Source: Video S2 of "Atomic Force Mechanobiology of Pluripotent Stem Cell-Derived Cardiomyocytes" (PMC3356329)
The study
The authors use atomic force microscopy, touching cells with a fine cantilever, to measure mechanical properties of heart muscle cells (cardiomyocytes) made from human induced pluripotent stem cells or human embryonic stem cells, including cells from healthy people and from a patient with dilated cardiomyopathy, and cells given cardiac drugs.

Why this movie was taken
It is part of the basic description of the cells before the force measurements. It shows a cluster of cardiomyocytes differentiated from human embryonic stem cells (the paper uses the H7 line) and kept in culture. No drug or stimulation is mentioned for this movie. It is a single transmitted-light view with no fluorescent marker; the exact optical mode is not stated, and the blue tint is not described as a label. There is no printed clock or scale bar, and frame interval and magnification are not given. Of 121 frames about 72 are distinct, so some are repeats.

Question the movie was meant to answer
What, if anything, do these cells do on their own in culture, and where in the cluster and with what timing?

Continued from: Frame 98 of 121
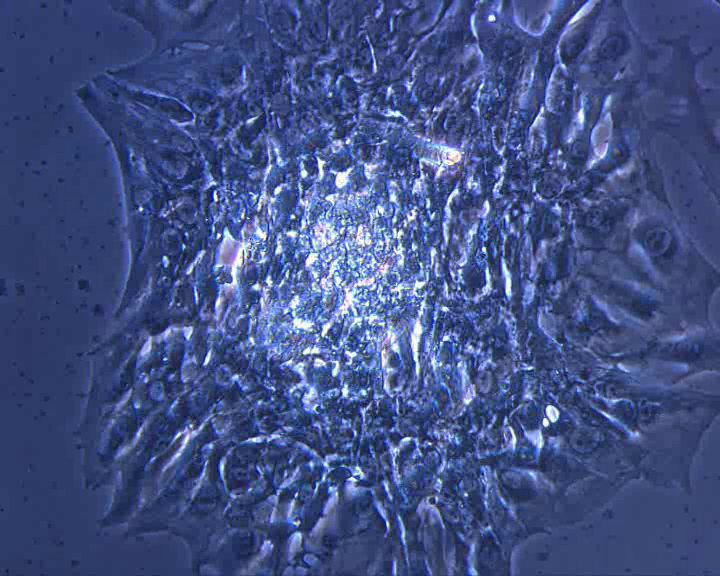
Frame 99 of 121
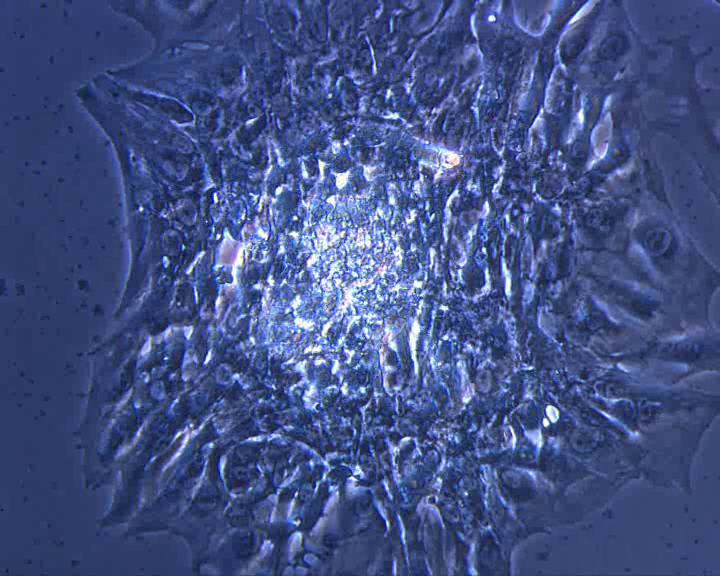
The core contracts a third time, and on schedule: the onset at frame 99 comes about 45 frames after the second, close to the first interval of 44. In a single frame step the core gains more than four-fifths of its usual shortening. The bright-tipped cell at the upper border shifts inward, the granules converge, and the elongated cells just below the core move in with them. The inner skirt is drawn along less far, about two-thirds of its usual shift, and the flat cell with a visible nucleus and the far edge stay put, so the field has not drifted.

Two nearly equal intervals without applied stimulation make a regular, spontaneous rhythm the best reading, and a one-off or strongly irregular twitch unlikely. Probably a stable pacemaker group fires and gap junctions carry the impulse through the core, releasing calcium that engages myosin almost together. Repeated frames could hide a difference of a frame or two, and the unknown frame interval prevents a rate. The core again leads its surroundings, but the step is too coarse to resolve conduction or a starting site, and recoil has yet to follow.

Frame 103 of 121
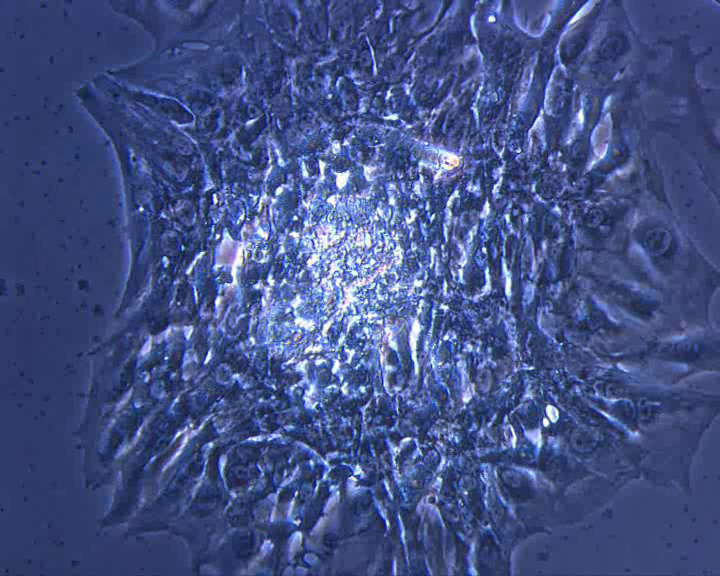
The core reaches full shortening at frame 101 and is only just beginning to ease at frame 103, four frames after its third onset. The bright-tipped cell at its upper border moved further inward after the first step and is now held there, and the inner skirt has caught up to its full inward shift. The pale cell on the opposite flank edges slightly away from the centre, as it also did just after the peak in both earlier beats, so early local relaxation or uneven strain is likelier than flicker.

Shortening that completes in the surroundings after the core fits force spreading outward through coupled or mechanically linked cells. Probably cytosolic calcium is still high enough for troponin to allow crossbridge cycling over most of the tissue, while the stretched skirt and matrix store elastic energy for recoil. The core eased this slightly at frames 17 and 60 too, before its main relaxation. The third beat keeps its familiar shape so far, but its relaxation has barely begun.

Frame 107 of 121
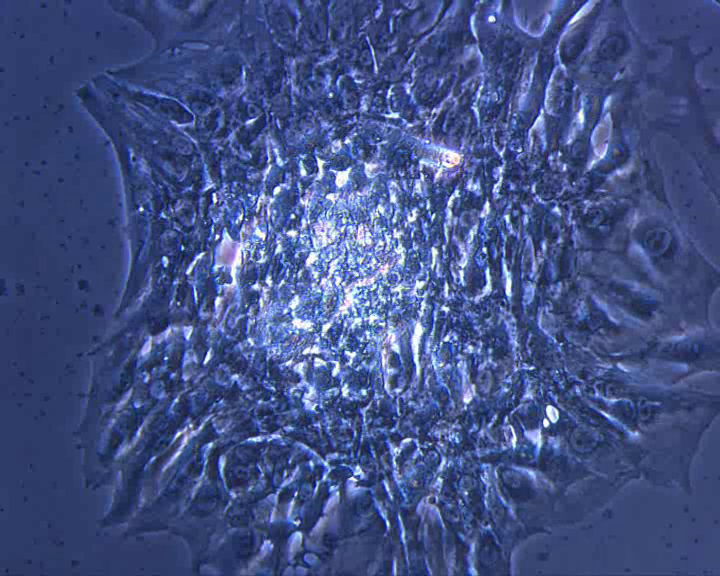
The core relaxes from its third contraction, again before its surroundings. About half of its shortening is gone at frame 105, and by frame 107 the core lies slightly beyond its resting spread, with the granules, the elongated cells just below and the pale flank cell all displaced outward. The bright-tipped cell at the upper border has recoiled only about halfway, and the inner skirt is still mostly drawn in. The far edge stays anchored. The granules look less glaring and more spread, as thinning would explain, though focus may contribute.

The flank cell's move at frame 103 thus was the start of a real outward shift, one that also followed the first two beats. Three recoils in the same order, with a core that briefly over-expands while its border is still shortened, suggest that cells around the core are also contractile and relax later, stretching it; slow viscous recoil of the skirt is the alternative. Probably calcium has fallen far enough in the core for crossbridges to detach. The border still has settling to do, as it did in the earlier beats.

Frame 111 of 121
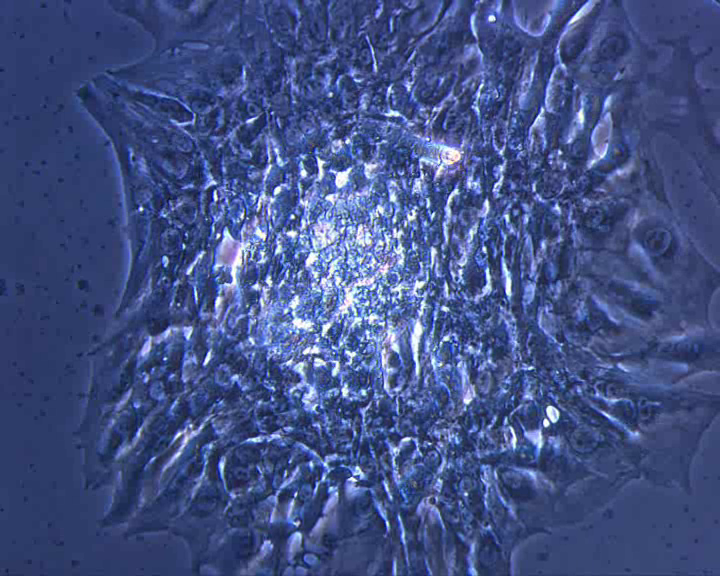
The third relaxation finishes around the core. The bright-tipped cell at the upper border makes the larger part of its recoil by frame 110, swinging slightly past its resting place, and holds there through frame 111. The inner skirt gives up nearly all its remaining inward shift over the same frames, the pale flank cell comes back toward the core, and the core's slight extra spread disappears. The far edge stays fixed.

The same late phase followed the first two beats, so all three share a sequence of abrupt shortening, short hold and relaxation from the core outward. Such consistency suggests a fixed mechanical layout, although slower calcium clearance by the cells around the core would also repeat from beat to beat. Probably few crossbridges remain attached, and stretched matrix, titin and neighbouring cells are restoring the last of the length. The next beat, if the interval of about 44 frames holds, would fall well after frame 121, so the cluster should stay at rest until the movie ends.

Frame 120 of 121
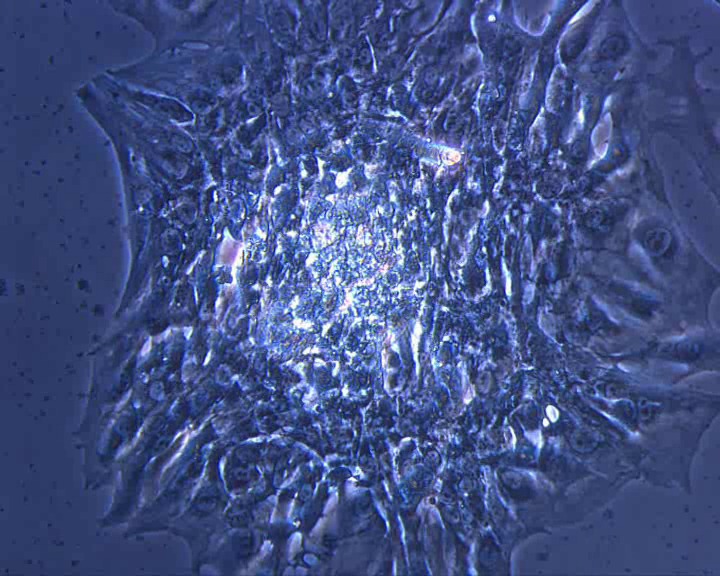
The core is back at rest after its third beat and stays relaxed through frame 120: the bright-tipped cell at its upper border, the central granules, the elongated cells below and the anchored skirt hold position to within flicker. This is the quiet expected about 21 frames past an onset, since a fourth beat would fall near frame 143, after the movie ends.

The movie's answer is that these cells very probably beat on their own: three contractions of the same core, about 44 frames apart and nearly equal in size, each returned the tissue to the same resting shape. The inner skirt was drawn in and released each time, later than the core, while the far margin scarcely moved. Probably a pacemaker group drives coupled cardiomyocytes, with calcium now low, stores refilled and the membrane drifting toward threshold. Two intervals support regularity but cannot measure its variability, and with repeated frames and no clock the rate stays unknown. The pacemaker's location, conduction through gap junctions and the identity of the outer cells would need voltage or calcium imaging and cell-type markers.

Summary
A cluster of human embryonic stem cell-derived heart cells very probably beats on its own: a thick core contracts and relaxes inside a flat skirt anchored at its margin. The core rests through frame 9, begins to shorten at frame 10 and is fully shortened at frames 13–16. It has mostly relaxed by frame 19, and the surroundings settle by frames 25–27. The same sequence begins at frame 54 (peak 58, core mostly relaxed by 62–64, settled by about 71) and frame 99 (peak 101, core relaxed by 107, settled by about 114). The core then stays at rest through frame 120.

In other work on the same cell line, calcium entering through L-type channels triggers release from stores, and the store pump supports most of the transient (PMC2671137); troponin then lets myosin pull until calcium is removed. Gap junctions can couple cells. Here, stretched skirt, matrix and titin probably restore length. None of these molecular steps is visible. Movement occupies roughly a third of each cycle, but without a clock seconds cannot be given.

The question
The movie answers this largely. Cells on all sides move inward toward the middle of the core, which loses roughly 7% of its projected area in each beat. A bright-tipped cell at the upper border travels farthest, but the lower side contracts too. The inner skirt is drawn in over a smaller distance, and the far margin scarcely moves.

Onsets at frames 10, 54 and 99 give intervals of 44 and 45 frames, and the three beats are nearly equal in size. This suggests a regular rhythm but cannot measure variability, since repeated frames blur each onset by a frame or two. An exact loop is unlikely, because each onset is caught at a different stage of its rise. Beat rate, starting site, conduction and cell identity remain unknown. Spontaneity also rests on the background mentioning no stimulation.

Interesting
The core relaxes first and the tissue around it about three to four frames later, in all three beats. Cells around the core could clear calcium more slowly, or adherent tissue could recoil slowly. The order is fairly certain; its cause is not. Sheets of other stem cell-derived heart cells also relax from the centre outward (PMC7511828). Calcium imaging combined with stiffness mapping would separate these.

During late relaxation (frames 21, 64 and 107) the core spreads slightly beyond its resting size while its surroundings are still drawn in. Contractile cells at its border may still be shortened and stretch it, or it may rebound elastically. Confidence in the small movement is moderate, because it repeats. Troponin staining and traction force microscopy around the core would test it.

Shortening takes about two or three frames, whereas relaxation of core and surroundings takes about ten. The slow phase could reflect calcium removal in immature cells, or viscous resistance from surrounding tissue. High-speed calcium and motion recording, before and after partial SERCA inhibition, would show whether calcium decay limits relaxation.

